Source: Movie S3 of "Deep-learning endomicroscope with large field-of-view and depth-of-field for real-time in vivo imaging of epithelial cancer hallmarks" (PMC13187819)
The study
The authors build PrecisionView, a pen-sized handheld contact microscope with a phase mask and neural-network image reconstruction, and test it on targets, excised tissue and the mouths of healthy volunteers.

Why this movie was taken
It is part of the in vivo test in healthy volunteers. The tongue surface of a living adult was painted with 0.01% proflavine, and the probe was moved over it by hand. Single greyscale panel of reconstructed frames. Illumination alternates at 1 Hz between blue (proflavine fluorescence, for epithelial cell nuclei) and green (label-free reflectance, in which haemoglobin absorption gives vessels contrast). By protocol the probe is held about 2 s per site, then shifted about 2 mm. Field 5.2 × 3.9 mm; scale bar 500 µm. Acquisition was about 15 frames per second; no clock is printed, and playback speed and the tongue region in each frame are not stated.

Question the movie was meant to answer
What surface and vascular structures can be seen in each imaging mode, and do they differ from place to place on the tongue?

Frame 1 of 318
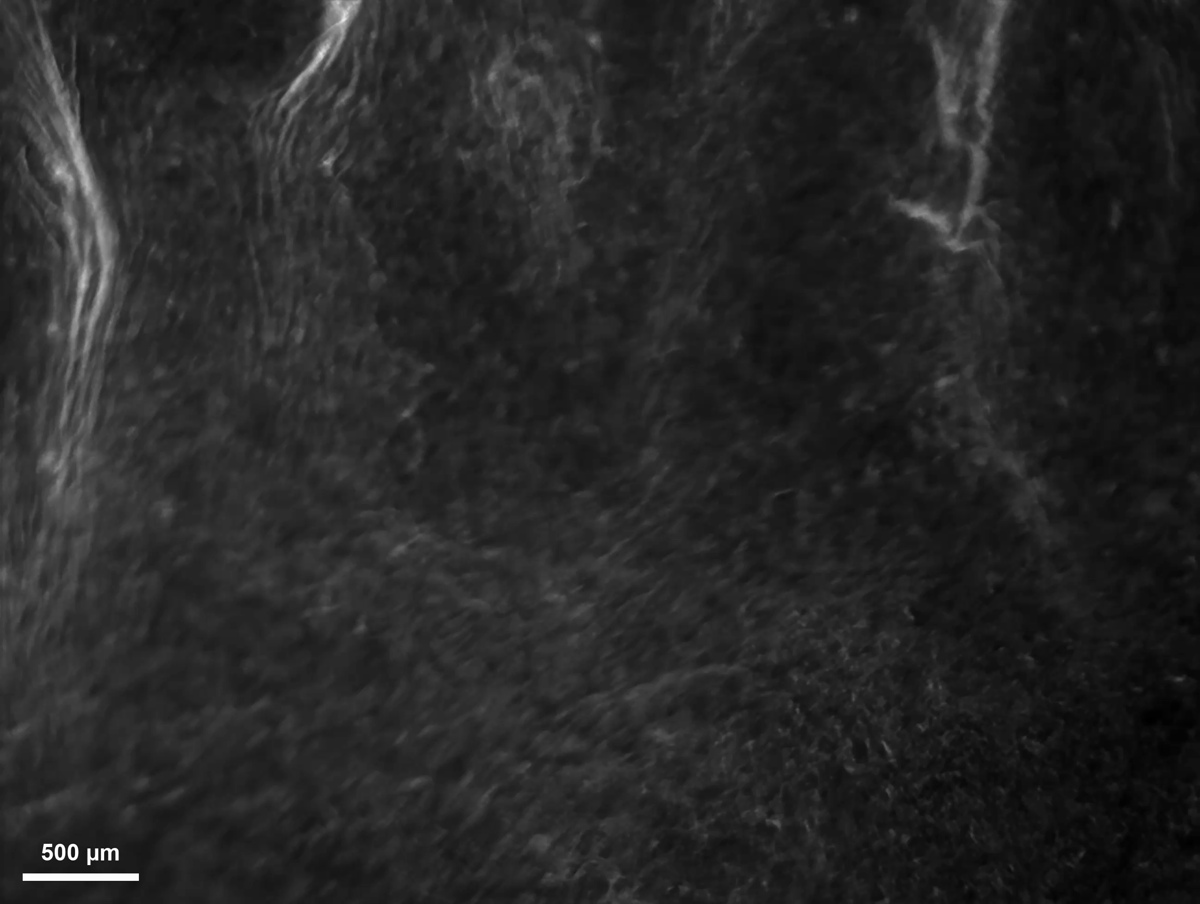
The tongue surface is a stratified squamous epithelium over a vascular lamina propria. Basal cells divide, and their daughters flatten as they rise and are shed. On the dorsum, the epithelium builds keratinized filiform papillae and scattered, vessel-rich fungiform papillae; the underside is smoother and thinly covered. Proflavine binds DNA, so under blue light it should mark the nuclei of superficial cells, though keratin and debris also take it up. Under green light, haemoglobin in red cells absorbs, so capillaries should appear dark without a label. The experiment alternates the two to ask how surface and vessels differ between sites.

The epithelium is probably being seen here in fluorescence, since bright strands stand out on a dim, finely mottled background and no dark vessel network is visible. The strands run in roughly parallel bundles, some several hundred micrometres to over a millimetre long, that splay into finer lines. They are probably stain held in surface creases or on keratin or mucus, as nuclei would be separate dots of roughly 10 µm. The mottling may include nuclei, but I cannot resolve them individually with confidence. No clear papillae are evident, which hints at a smoother region, although contact pressure could flatten them.

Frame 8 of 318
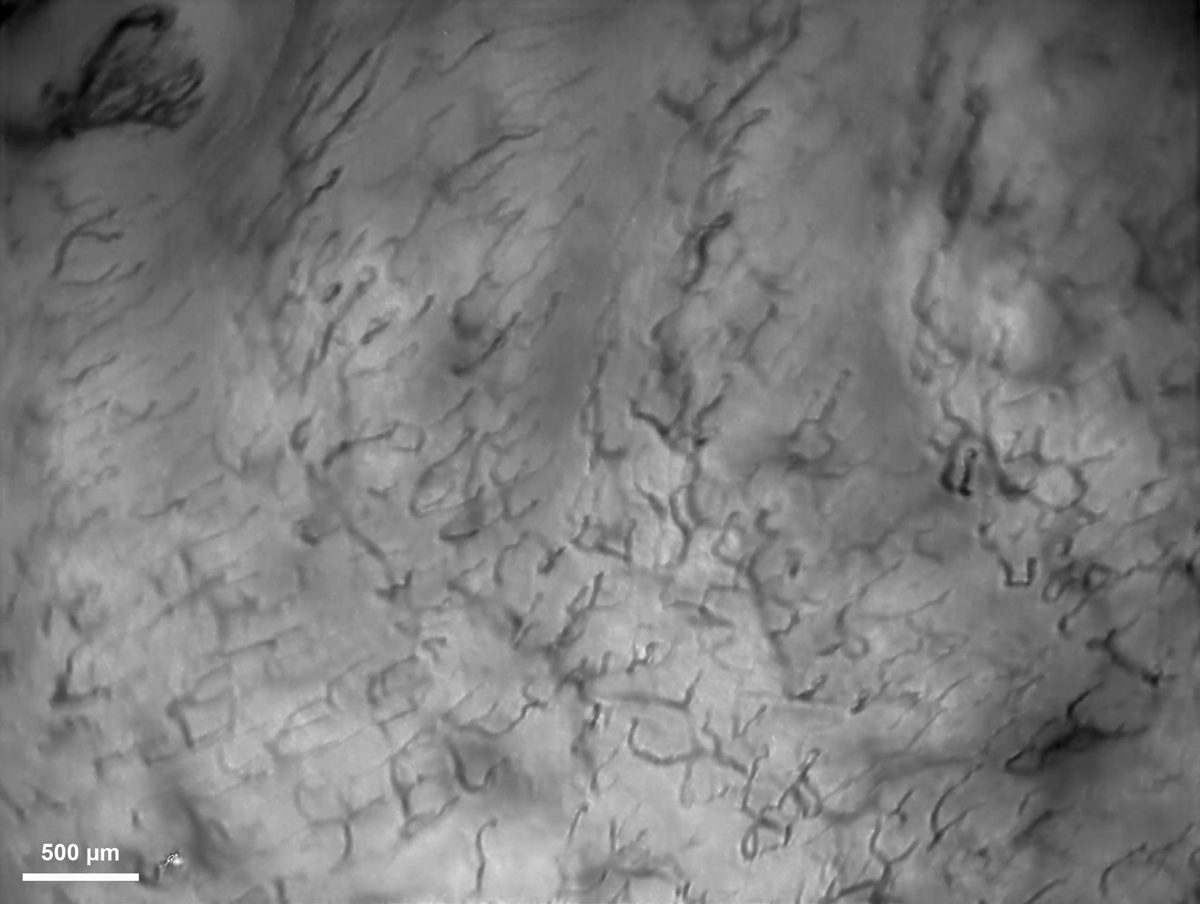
The epithelium itself has not changed: the switch to green light now reveals the blood supply beneath it. Haemoglobin in red cells makes the capillaries dark, and as the light changes, vessels appear while the stained strands fade from the same site. The strands do not trace the vessels, which supports stain held at the surface.

Capillaries rise as short branches and hairpins, many 100-300 µm long. Such loops typically run up connective-tissue papillae, bringing oxygen and nutrients close to an avascular epithelium. In one region they lean nearly parallel, perhaps laid over by the probe, while elsewhere they curl and join into an irregular mesh. At one edge, a dense coiled tuft about 0.6 mm across is probably a fungiform papilla, which weakens my earlier suggestion of a smooth region.

The vessels then shift together by roughly 0.3 mm, keeping their shapes, so the tissue is sliding under the probe. Individual red cells cannot be followed, so flow is unknown.

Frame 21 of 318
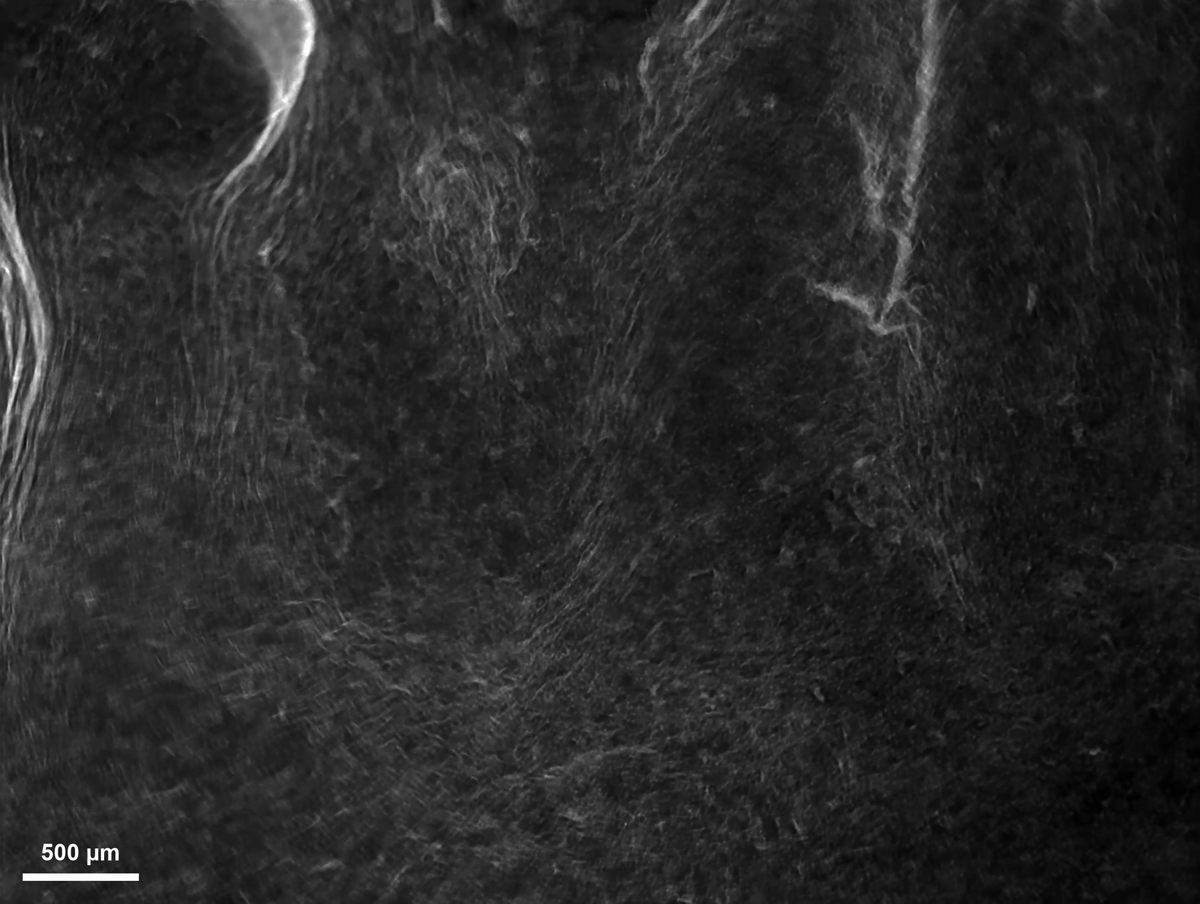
The probable fungiform papilla now shows both its blood supply and its surface at nearly the same place. Under green light its capillary tuft keeps its shape while the mucosa slides roughly 0.17-0.27 mm, least on the papilla's side of the field. The sheet therefore shears slightly, as soft tissue dragged by a probe would, though a small twist of the probe could add to this. When blue light returns the tissue is almost still, and proflavine fluorescence shows a smooth, dark, rounded area where the tuft lay, with a bright crescent and bundled lines along its sides. This is what a dome ringed by a groove would give, with stain pooling or keratin and mucus collecting around it, so the fungiform reading is strengthened.

Elsewhere a long bright crease and finer strands run in roughly the same direction as nearby rows of capillaries, slightly offset. Surface folds and the connective-tissue ridges carrying the vessels may therefore share an orientation, so my earlier separation of the strands from the vessels was too strict. A whorl of strands about 0.5 mm wide has no matching vessel tuft, so it is probably a surface feature. The fine mottling still does not resolve convincingly into nuclei.

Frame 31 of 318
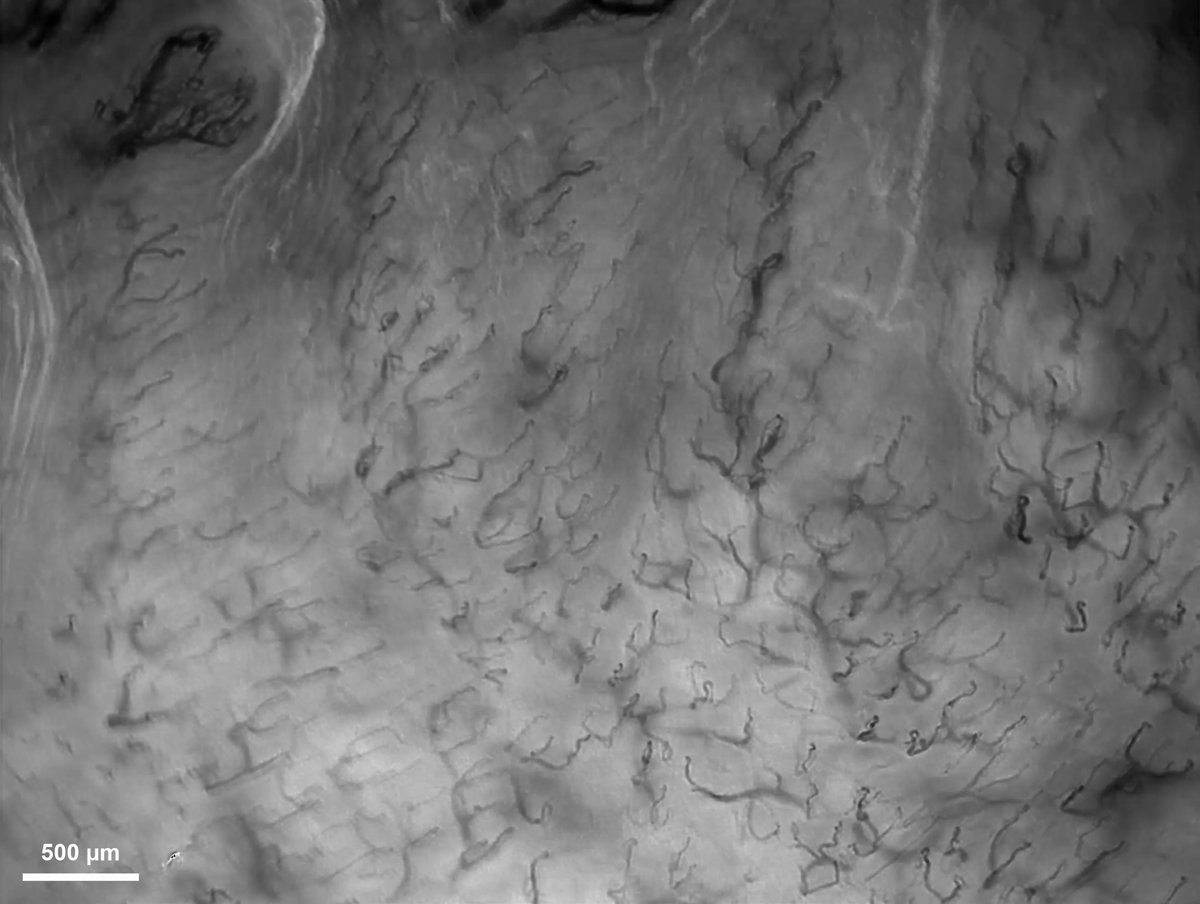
The tongue surface has held still under the probe for about half a second, so this frame shows how the surface is laid out over its blood supply. The stained strands stay visible at the same positions while the capillaries return, probably because the frame catches both illuminations, although keratin reflecting green light could contribute.

The capillary tuft lies inside the rounded area bounded by the bright crescent, which further supports a fungiform papilla with a stained margin. The long crease runs between two rows of capillaries, roughly 0.4-0.5 mm from each, and a fainter band of strands follows a vessel-poor strip. This sharpens my earlier "slightly offset": the strands probably mark grooves or folds between vascular ridges. The whorl still has no tuft beneath it.

The loops remain dark, so red cells still fill them and contact pressure has not emptied them, but whether blood is moving cannot be seen.

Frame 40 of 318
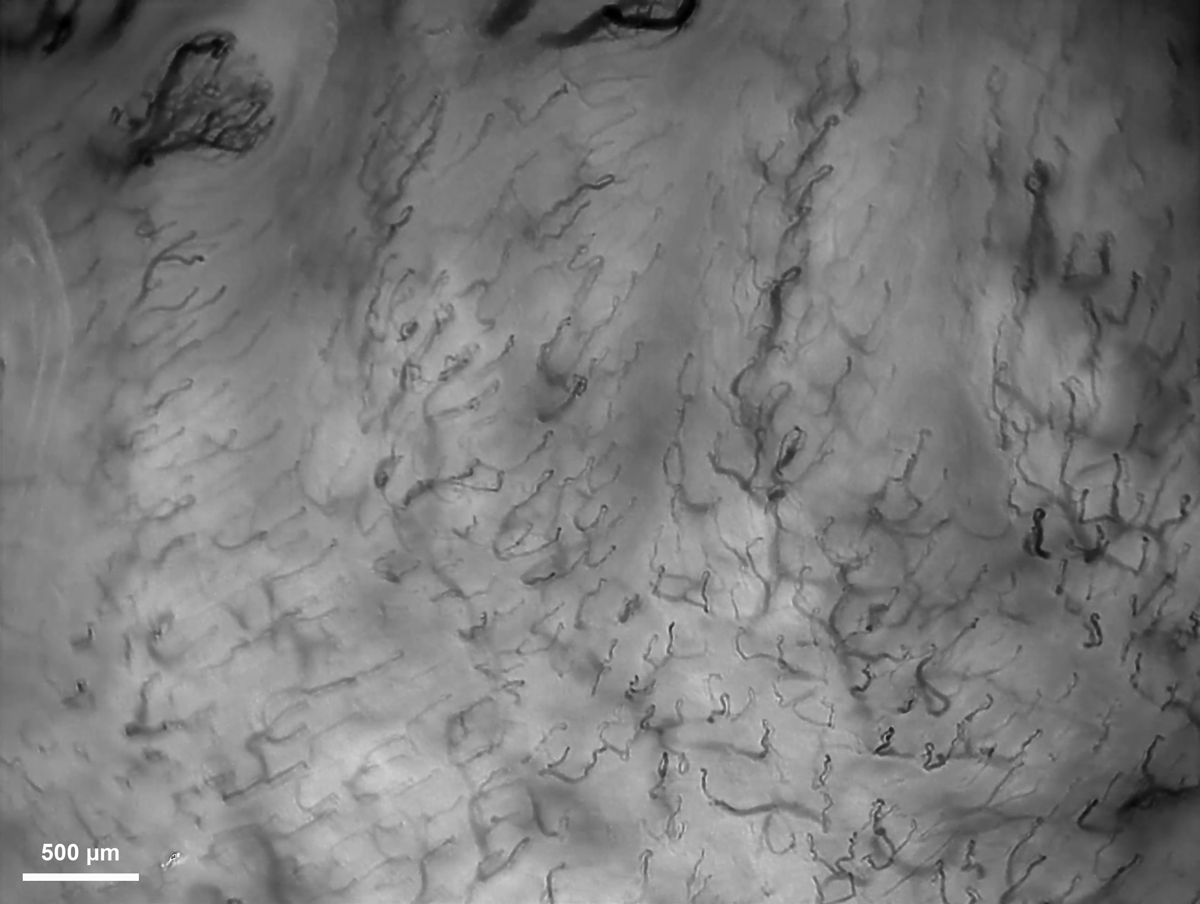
The living tissue is unchanged, and the loss of the strands in these nine frames comes from the light, which is now purely green. The stained strands vanish within two frames while every capillary persists, so proflavine fluorescence made most of them, and keratin reflecting green light, which I had allowed for, contributed little. The pale rim around the tuft and faint curved lines beside it do survive, so those probably have real surface relief or thicker keratin. The long crease leaves no clear trace, which makes my groove reading less certain; stained mucus or keratin is equally possible.

The tuft shows thick trunks giving rise to a fan of finer loops, as expected of a fungiform papilla's core. A second thick, dark loop lies beyond it, only partly exposed, and may supply another papilla. Capillaries elsewhere remain single branches or hairpins, in rows or scattered. All drift together by about 0.1 mm without changing calibre, so I see no vascular response to the probe; flow remains unresolved.

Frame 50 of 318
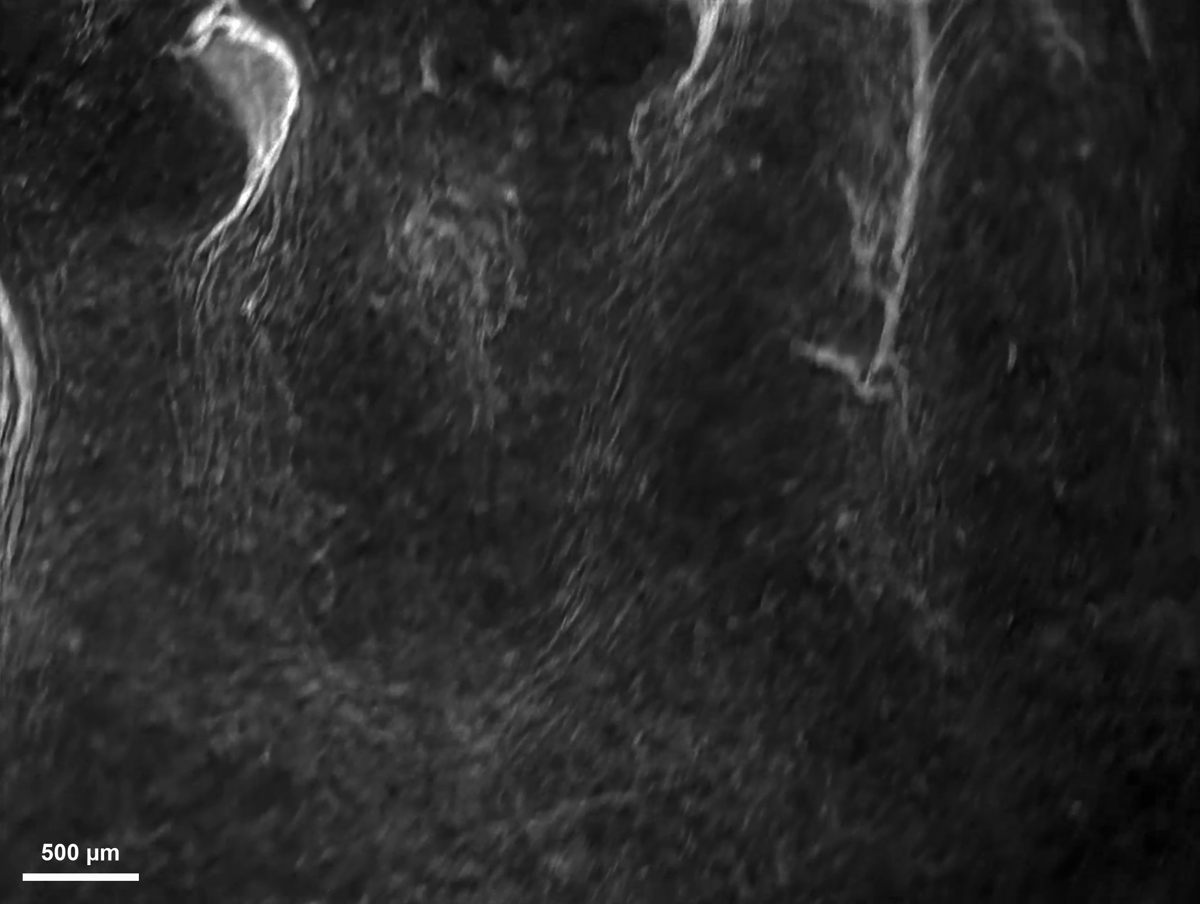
The epithelium again shows its stained surface as blue light returns, and the strands come back in the same pattern while moving with the tissue. The forked crease and the crescent shift together by about 0.2 mm and keep their shapes, so the stain is anchored to the tongue rather than to the probe. This favours stained keratin or surface folds over loose mucus, though adherent mucus remains possible.

As the two modes overlap briefly, the capillary tuft lies within the dark area beside the crescent. The pale rim and curved lines that survived in green light match the two brightest stained structures, the crescent and the bundle flanking it. Proflavine therefore probably gathers where relief or keratin is greatest, as at a fungiform papilla's margin. The papilla's darkness may reflect low surface stain or blue light absorbed by its haemoglobin. The vessels blur during the slide but reappear unchanged, so no vascular response is evident. The mottling still does not resolve into convincing nuclei.

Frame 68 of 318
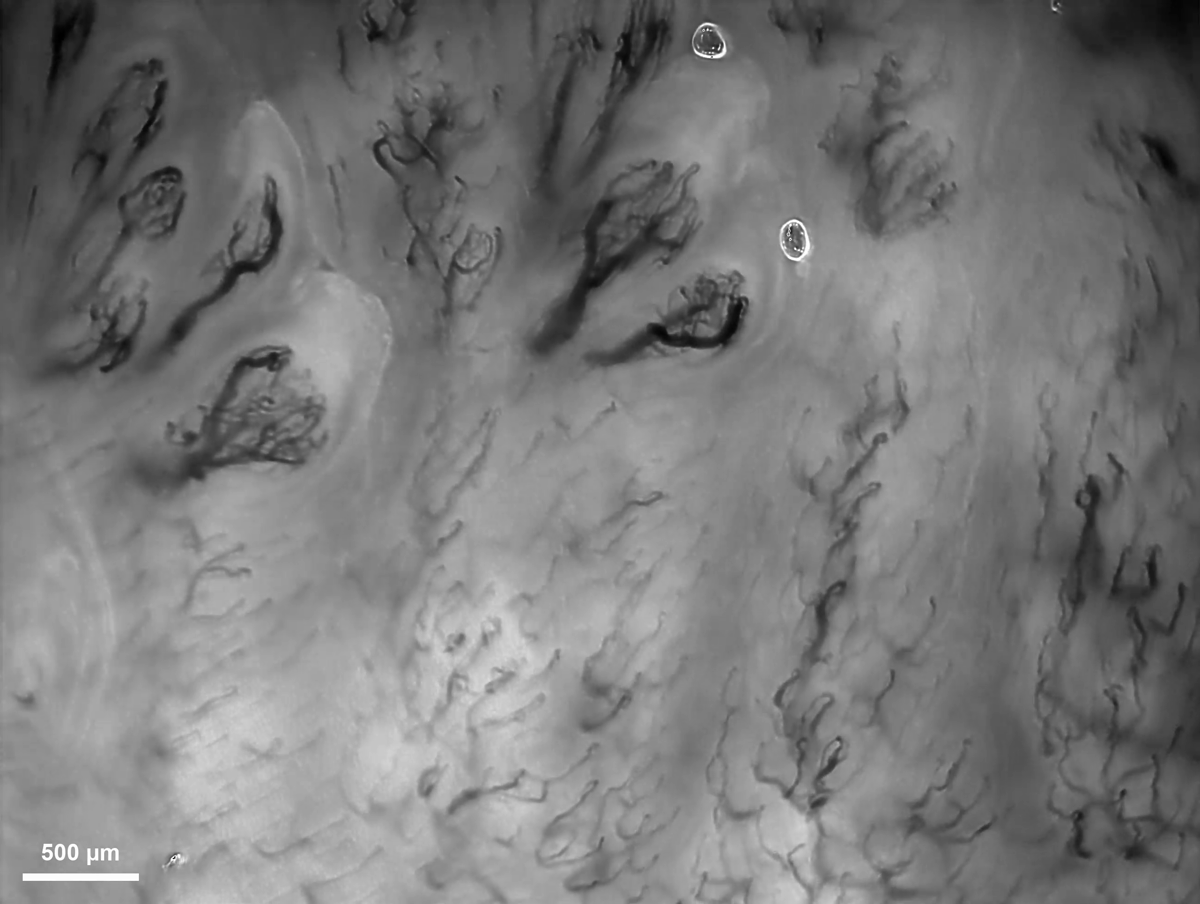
The tongue has slid about 1.1 mm under the probe, bringing in a cluster of papillae whose blood supply differs sharply from the neighbouring mucosa. It then stays nearly still under green light. At least six compact tufts, about 0.3-0.65 mm across, have thick trunks branching into fine loops, whereas the surface beyond them carries only slender hairpins and branches in rows. Their size fits fungiform papillae, which averaged 0.40-0.85 mm across between volunteers in other work [PMC6611804], and a rich capillary bed would support a thicker core and any taste buds. Large filiform papillae, about 0.36 mm across and more closely packed [PMC10721919], or foliate folds remain possible.

As the modes overlapped, dark tufts lay inside two unstained areas, each with a stained crescent on the same side, beyond the tuft's tip. The earlier loop now sits inside its own pale rim, supporting a second papilla. Trunks mostly slant alike, so the papillae are probably tilted or pressed over. This revises my ringed-groove picture: stain edges one side only, probably where the papilla overhangs. A probable air bubble moving with the second crescent suggests a fluid-filled crevice. The tufts sharpen without visibly changing calibre, so this is focus, not vessel filling.

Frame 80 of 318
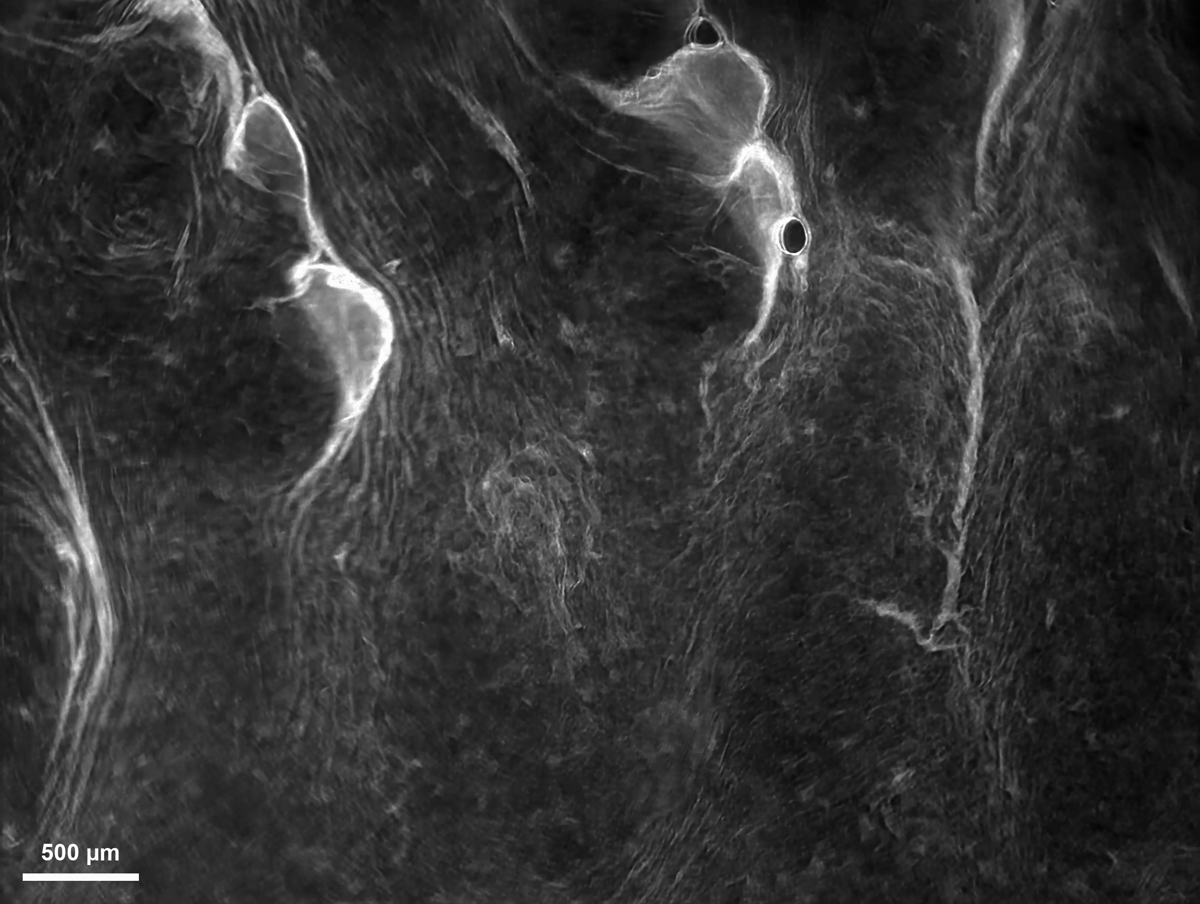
The papillae stay in place while blue light replaces green, so their surface can be laid directly over the vessels just seen. At least four tufts lie in dark areas, each next to a stained pocket on the same side, where green light showed pale rims. Each pocket is a hazy film with a bright edge. The two probable bubbles have barely moved and are now dark holes in or against that stain, as gas excluding dye would be. Proflavine-stained fluid therefore probably pools beneath tilted papillae, though keratin may brighten the edges.

Fine stained lines skirt the nearest pocket and fan out beyond it, suggesting surface folds bent around the papilla. The long crease again follows a vessel-poor strip between two capillary rows, favouring a groove.

I must correct my view that the whorl had no vessels: a cluster of small loops lies beside and partly under it, offset much as the pockets are from their tufts. It may be a smaller papilla with a frayed surface. Individual nuclei remain unresolved.

